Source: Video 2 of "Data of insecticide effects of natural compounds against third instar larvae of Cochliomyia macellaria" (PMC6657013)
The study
The authors place groups of 20 third-instar larvae (L3) of the blowfly Cochliomyia macellaria, which causes myiasis in livestock, on filter paper impregnated with Curcuma longa leaf essential oil or its major constituent, α-phellandrene, dissolved in ethanol, and examine them at set times after contact.

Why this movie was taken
It documents the α-phellandrene test beside its solvent control. Four stereomicroscope clips are shown together, each a round field on black: a (top left), ethanol control at 6 h; b (top right), ethanol control at 24 h; c (bottom left), 1.47 µL/cm² α-phellandrene at 6 h; d (bottom right), same dose at 24 h. There is no stain or fluorescent marker; colours are those of the specimens under the microscope light. The hours are time since exposure began, not movie length. No clock or scale bar is visible, and the frame interval is not stated.

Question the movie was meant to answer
How do the movement and appearance of the animals compare between control and treated groups at each time?

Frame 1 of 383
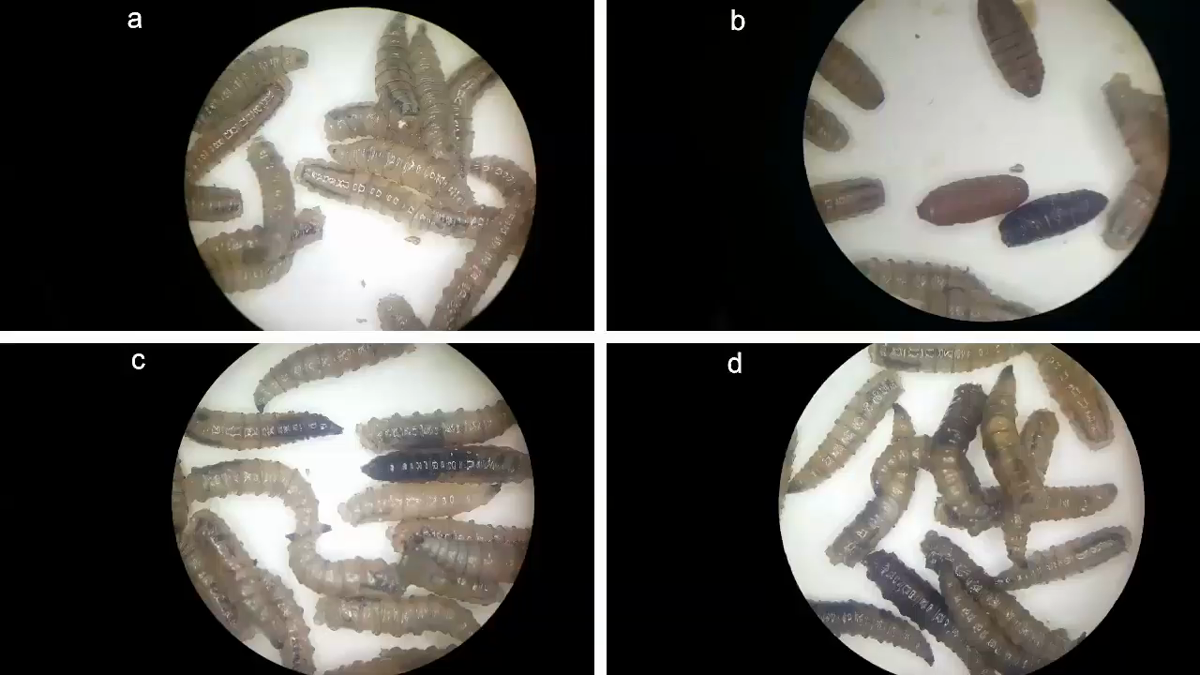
These blowfly maggots are late third-instar larvae, soft tubes whose body-wall muscles squeeze against pressurised haemolymph. Waves of contraction carry them forward, mouth hooks at the tapered head anchor each step, and paired spiracles at the blunt rear admit air. Normally, feeding ends, the larva wanders, and ecdysone then makes it shorten while its cuticle is cross-linked and tanned into a puparium. The experiment asks whether α-phellandrene, a lipophilic monoterpene that could enter through cuticle or spiracles, disrupts movement and this transition.

At 6 h the ethanol controls are elongated, segmented and fairly evenly pale, so they are still larval. At 24 h four controls look compact and tanned, consistent with pupariation: a smooth reddish barrel, a very dark one beside it and two brown, ringed bodies partly cut by the far margin. Rings do not count against this, because a puparium is the larval cuticle and keeps its segment lines; the very dark animal could still be abnormal. Other controls remain larval.

Treated animals at 6 h already include larvae darkened at the tapered end or along much of the body, and at 24 h several are dark yet still long or bent. Darkening without barrel formation suggests melanisation from tissue damage or death rather than normal tanning, though this is inference. One still frame cannot show which animals can move.

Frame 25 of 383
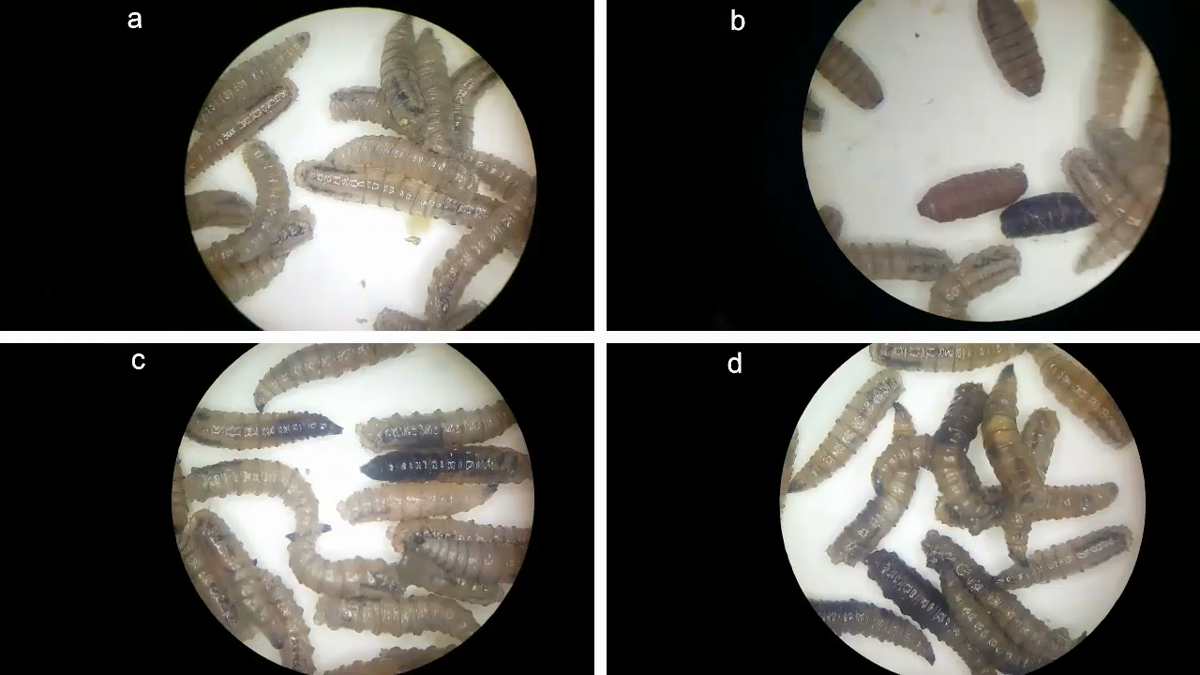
The ethanol controls still have working locomotor circuits and body-wall muscles. At 6 h the larvae bend, shorten and slide past one another, and a yellowish fluid patch appears beneath the central group, probably regurgitated or excreted. At 24 h untanned larvae crawl into view, and one swings round and pushes over the very dark barrel-shaped animal. That animal and its reddish neighbour show no crawling and only tilt slightly as the larvae crowd in. Such stillness fits pupariation, in which the tanned cuticle becomes a rigid case, though a dead animal would also be still.

Treated larvae at 6 h hold their postures, pale ones included, so immobility is not confined to darkened animals. This suggests neuromuscular failure, but paralysis and death look alike here. At 24 h most are also still, but one tan larva at the field's edge is plainly moving: its blunt visible end, probably the tail because paired dark lines like tracheal trunks show through it, swings outward, and the highlights along its flank shift as it rolls. Nothing visible pushes it, so some neuromuscular function survives at this dose.

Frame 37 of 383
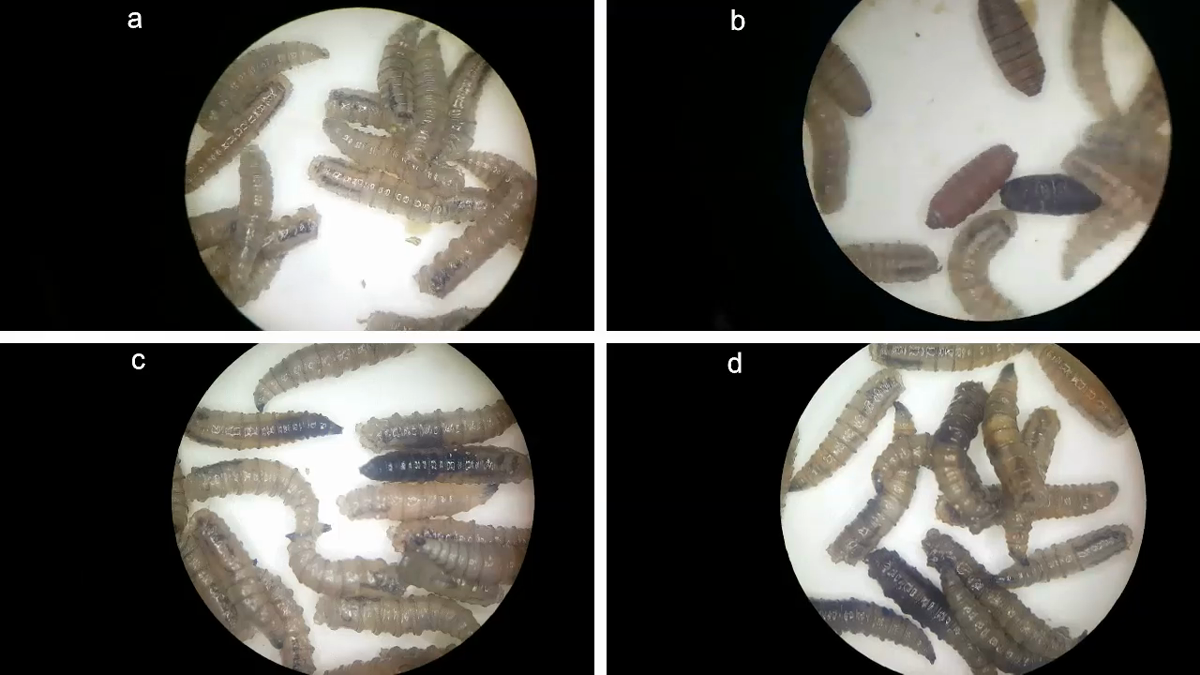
The 24 h controls contain two mechanical states: flexible larvae driven by muscle and rigid animals moved only by others. An untanned larva crawls in along the field's margin, while another arches its body sharply, which requires stronger contraction of the body-wall muscles on one side against the haemolymph. As its end reaches the reddish barrel, that animal swivels as one piece without bending or changing outline. A limp corpse would tend to deform, so this favours a sclerotised puparium, with the turn probably passive. The very dark neighbour, now more exposed as larvae draw back, is also short and holds its form, but its state is less certain.

The 6 h controls keep bending, straightening and sliding, so the solvent has not abolished motor control.

Most treated larvae hold their postures at both times, yet neither group is completely still. At 24 h the tan edge larva keeps rolling and shifting its tail, far more than any neighbour. At 6 h the blunt end of a pale, dark-tipped larva lifts slightly. Stillness in the rest, beside active controls, strengthens the case for motor failure, but still cannot separate paralysis from death.

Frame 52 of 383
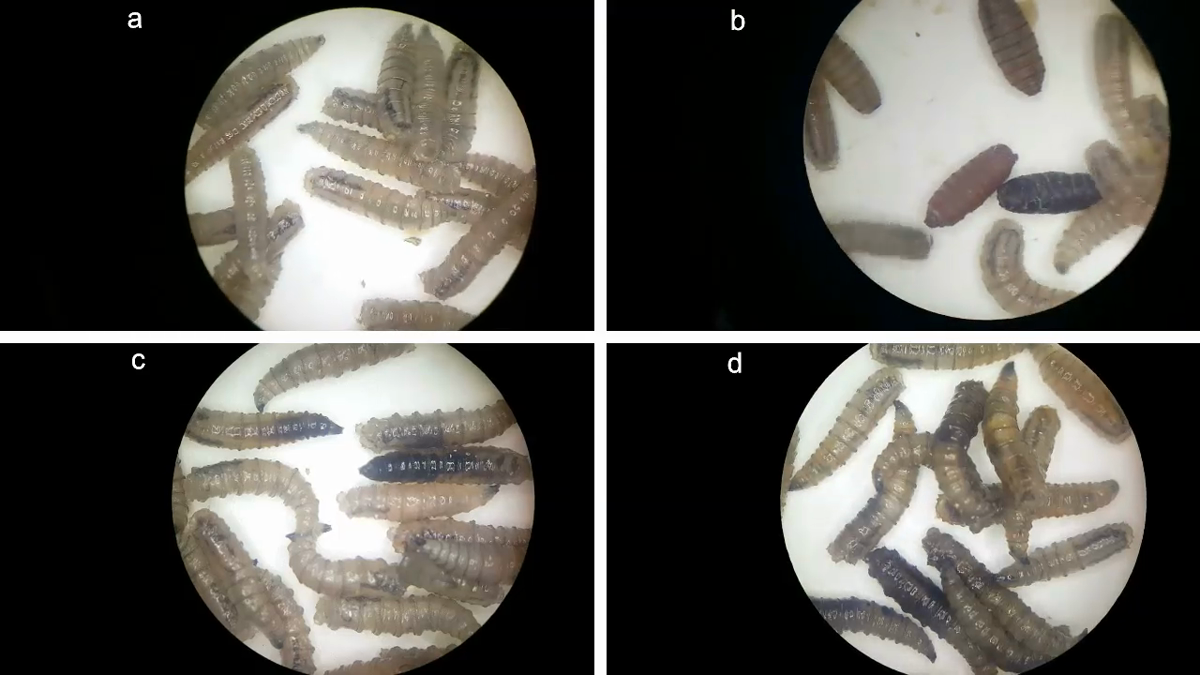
The untanned 24 h controls produce repeated, reversible muscle contractions, which is stronger evidence of working motor circuits than a single displacement. The arched larva straightens toward the two barrels and then curls away again, as body-wall muscles on opposite sides alternately shorten against the haemolymph. A neighbour's blunt end slides over the very dark barrel, withdraws, then returns. Through this contact the dark animal keeps its short outline and shows no bending of its own, so a rigid puparium becomes more likely, though not proven. The reddish barrel now stays put, consistent with its earlier turn having been passive.

At 6 h, a control larva in the central cluster pushes its tapered head out past its neighbours, probably probing by extending the front segments under haemolymph pressure.

Among treated larvae at 6 h only the pale, dark-tipped animal changes, its blunt end lifting slightly and slowly. At 24 h the tan edge larva rolls and broadens, then narrows again, while its neighbours stay still. Movement that reverses without a visible push points to muscle, but this larva does not advance.

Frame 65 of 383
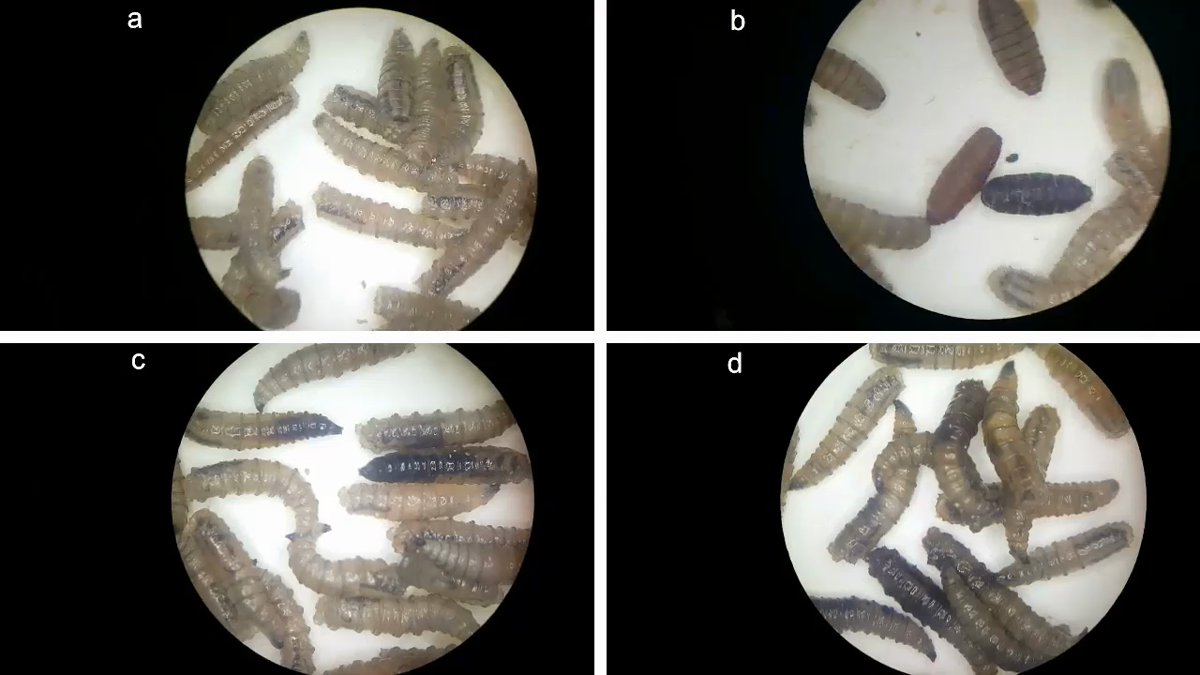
The 24 h controls again separate active muscle from rigid cuticle. An untanned larva advances until its end presses against the reddish barrel, then bends, and the barrel swivels without flexing. Its turn follows the push, which supports passive rotation of a hardened puparium. A small dark speck that looked joined to the barrel's tip is left behind, so it is probably loose debris or excreta rather than a spiracle. The very dark barrel shifts slightly but keeps its outline as neighbouring larvae pull back, while the curled larva opens its bend.

At 6 h, the central control that had probed forward draws its tapered front back in, and a neighbour becomes shorter and thicker. Because haemolymph is nearly incompressible, longitudinal muscle shortening should widen the body in this way.

Among treated larvae at 6 h, the pale, dark-tipped one lifts its blunt end a little further, slowly enough to miss beside the controls; the others remain fixed. At 24 h the tan edge larva rolls and slims, still in one place, so its muscles work without producing travel.

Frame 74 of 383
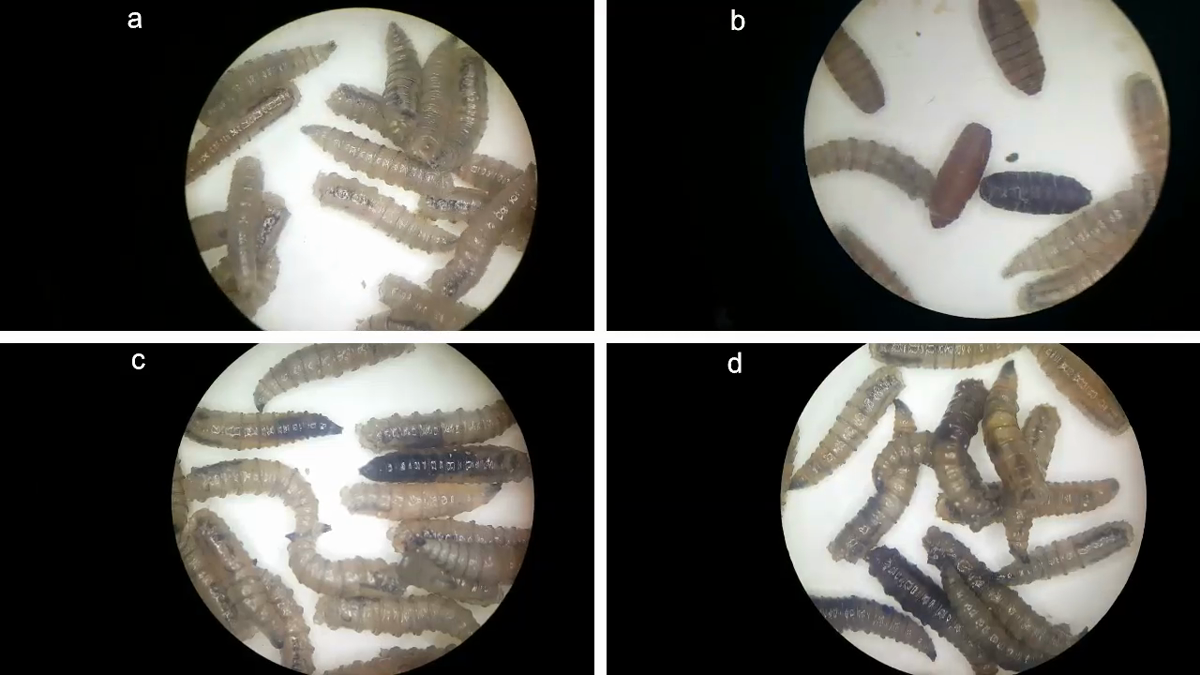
The controls now show the extension half of the crawling cycle, complementing the shortening seen earlier. In the 24 h group, a larva near the far margin unfolds and pushes out a pointed front. Rear contraction probably drives haemolymph forward while circumferential muscles narrow the front segments. The larva against the reddish barrel arches and lengthens as well, but dark streaks begin to show through the end that presses on the barrel. These are probably tracheal trunks leading to the rear spiracles, so the push may come from its tail.

As this larva presses in, the reddish barrel turns further without bending, again fitting a rigid puparium; the very dark one keeps its shape and hardly moves. A brown, ringed body at the margin also swings round, though its contacts are partly out of view, so this could be active or passive.

At 6 h, several controls likewise extend slender, pointed fronts, including one in the centre.

Treated larvae show no such cycle. At 24 h the tan edge larva keeps rolling in place while its neighbours stay still, and at 6 h the pale, dark-tipped larva moves too little here to judge.

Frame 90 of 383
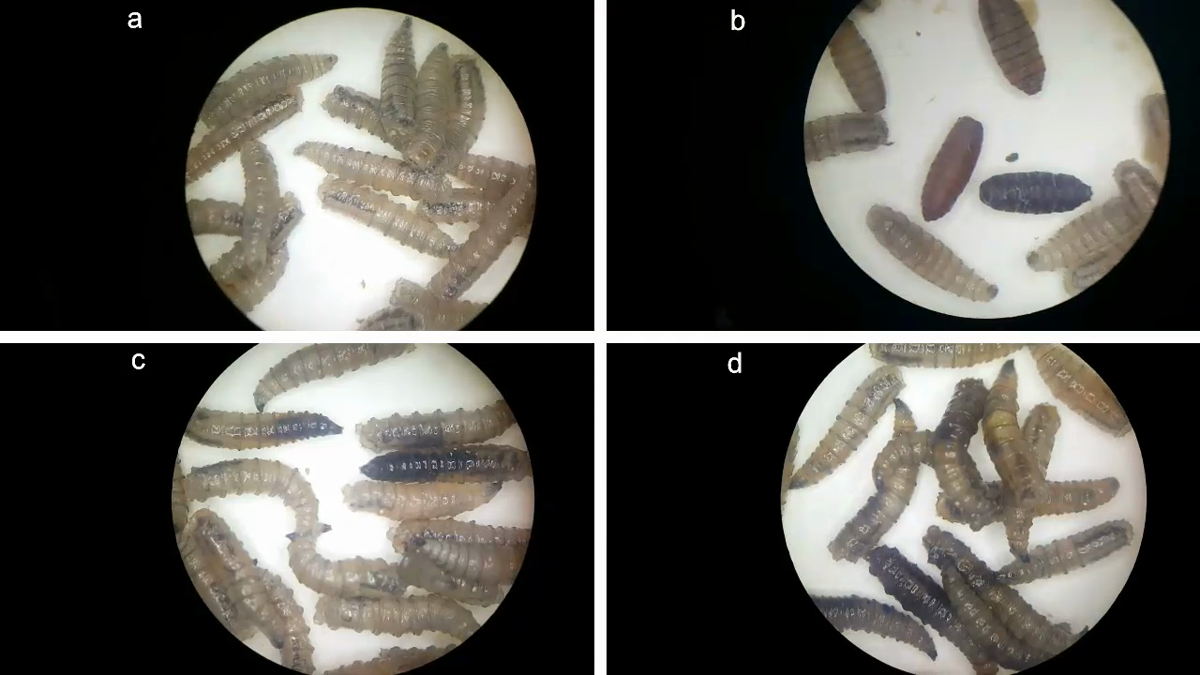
The 24 h control larvae switch quickly between extending and withdrawing, and the two barrels show what happens once they stop. The larva that was pressing on the reddish barrel bends, lets go and pulls back. Its end turns square and shows paired dark lines, as expected of tracheal trunks running to the rear spiracles, so it was most likely the tail that had pushed the barrel. After it lets go, the reddish barrel stays still, as expected if its turns were passive. The very dark barrel hardly moves.

Another larva comes in from the margin, stretches a pointed front with its rear nearly fixed, then draws the front in and thickens, probably a probe rather than a completed crawling step.

In the 6 h controls, the central larva arches and straightens, and others lengthen pointed fronts.

Most treated animals at both times stay still. At 24 h the tan edge larva rolls further and broadens, without travelling. The contrast still fits motor failure, whether paralysis or death, in most of the animals rather than all of them.

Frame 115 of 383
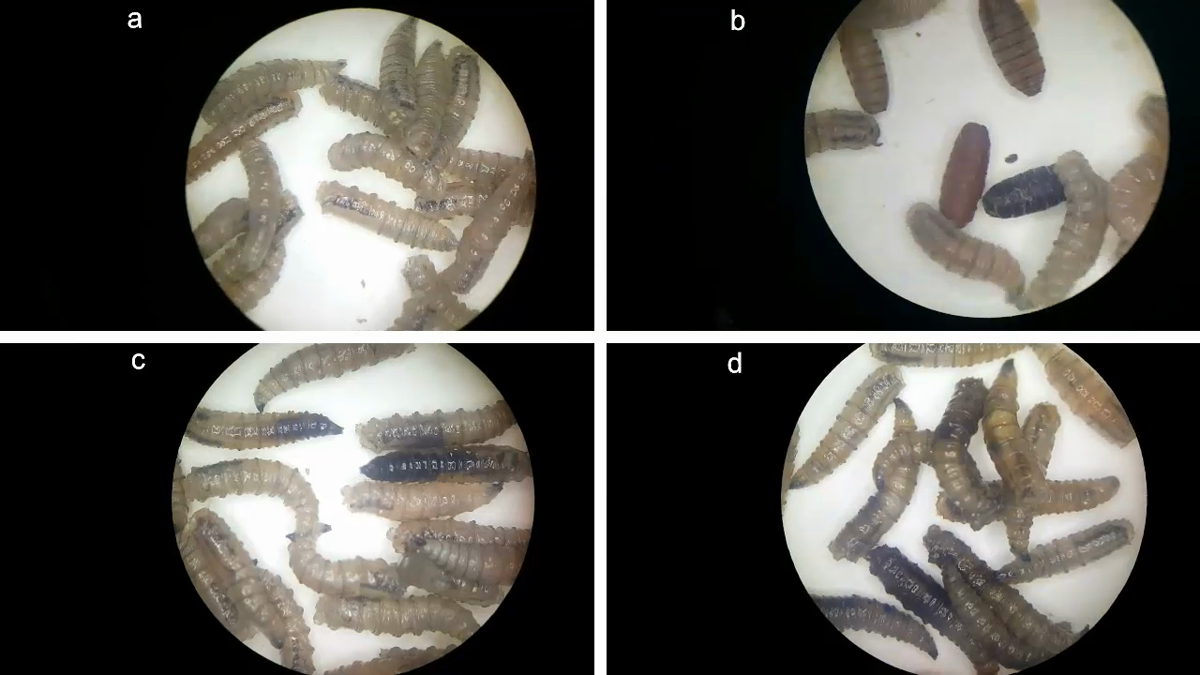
The untanned 24 h controls complete a fuller crawling sequence, and in doing so they test the very dark barrel mechanically. One larva stretches its narrow front along the margin, then draws its body in behind. Its flank and later its blunt end press on the dark barrel, which tilts as one piece without denting or flexing. This strengthens the case for a hardened case, though a stiff, melanised corpse could also respond this way.

The larva below the reddish barrel curls and straightens, then pushes its blunt end against the barrel, which swivels slightly. Its narrow, dark-tipped end, probably bearing the mouth hooks, faces away, so this push probably comes from the tail.

In the 6 h controls, the central larva shortens and thickens, its pointed front becoming rounded as it withdraws, while a neighbour curls its front aside and then extends it.

Treated animals mostly hold their postures at both times. The exception is the tan edge larva at 24 h, which rolls and shifts its tail along the margin with nothing visible pushing it, so weak muscle activity continues there.

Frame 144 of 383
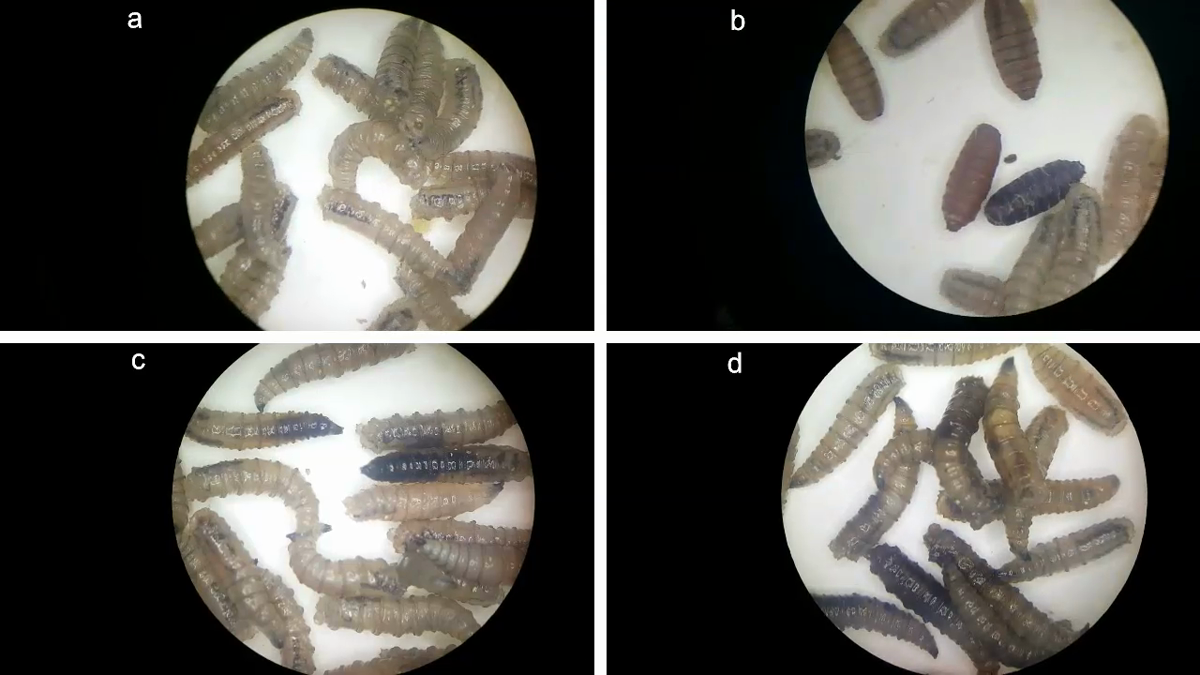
The untanned 24 h controls let go of both barrels, and neither barrel then moves by itself. The larva at the reddish barrel backs off and shortens at the margin, leaving the barrel almost still. The larva over the very dark barrel also pulls back; the barrel swings as one piece during this release, then holds its new angle until a blunt larval end touches it again. Fully exposed, it is short, ringed and undented, which favours a puparium over a stiff corpse without excluding one. At the far margin another larva sweeps across both brown, ringed bodies, and one of them rocks without bending while it is touched, so these too behave as rigid cases.

In the 6 h controls, the central larva curls into a hook, probably through one-sided contraction of longitudinal muscles, while another lifts and swings its pointed front.

Among treated larvae at 6 h, the pale, dark-tipped one lowers its blunt end by about a quarter of its body width, with no visible push. At 24 h the tan edge larva draws its tail into view and rolls. As its flank meets a stubby brown larva beside it, that animal begins to lean, so this second movement is probably passive.

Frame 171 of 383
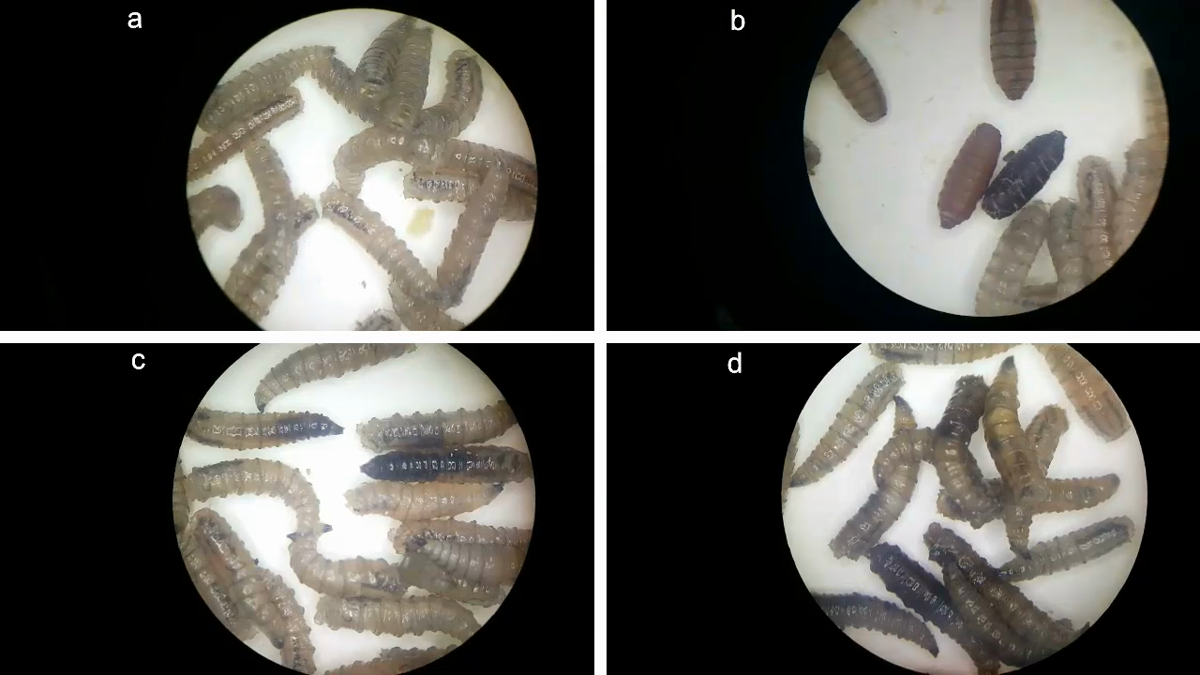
The untanned 24 h controls turn the very dark barrel further, supplying the force from outside it. A larva near the margin uncurls and brings its blunt end against the barrel, then bends and straightens again. The barrel swings by about 20° in stages, pivoting near the reddish barrel until it reaches the loose speck, without flexing or denting. This again favours a rigid puparium, though a stiff corpse remains possible. At the far margin the flexible larva that had crossed the brown, ringed bodies backs out of view under its own power, while those two bodies stay and shift only slightly.

Among the 6 h controls, the hooked central larva opens its bend, others reposition, and a curled larva enters from the margin, so one-sided contractions remain reversible.

Treated larvae at 6 h stay nearly fixed, except that the pale, dark-tipped one raises its blunt end again, reversing its earlier drop. At 24 h the tan edge larva's tail swings and switches between rounded and squared while its neighbours hold still. Repeated, reversible change in both animals points to residual contraction, though neither crawls, so motor failure is incomplete.

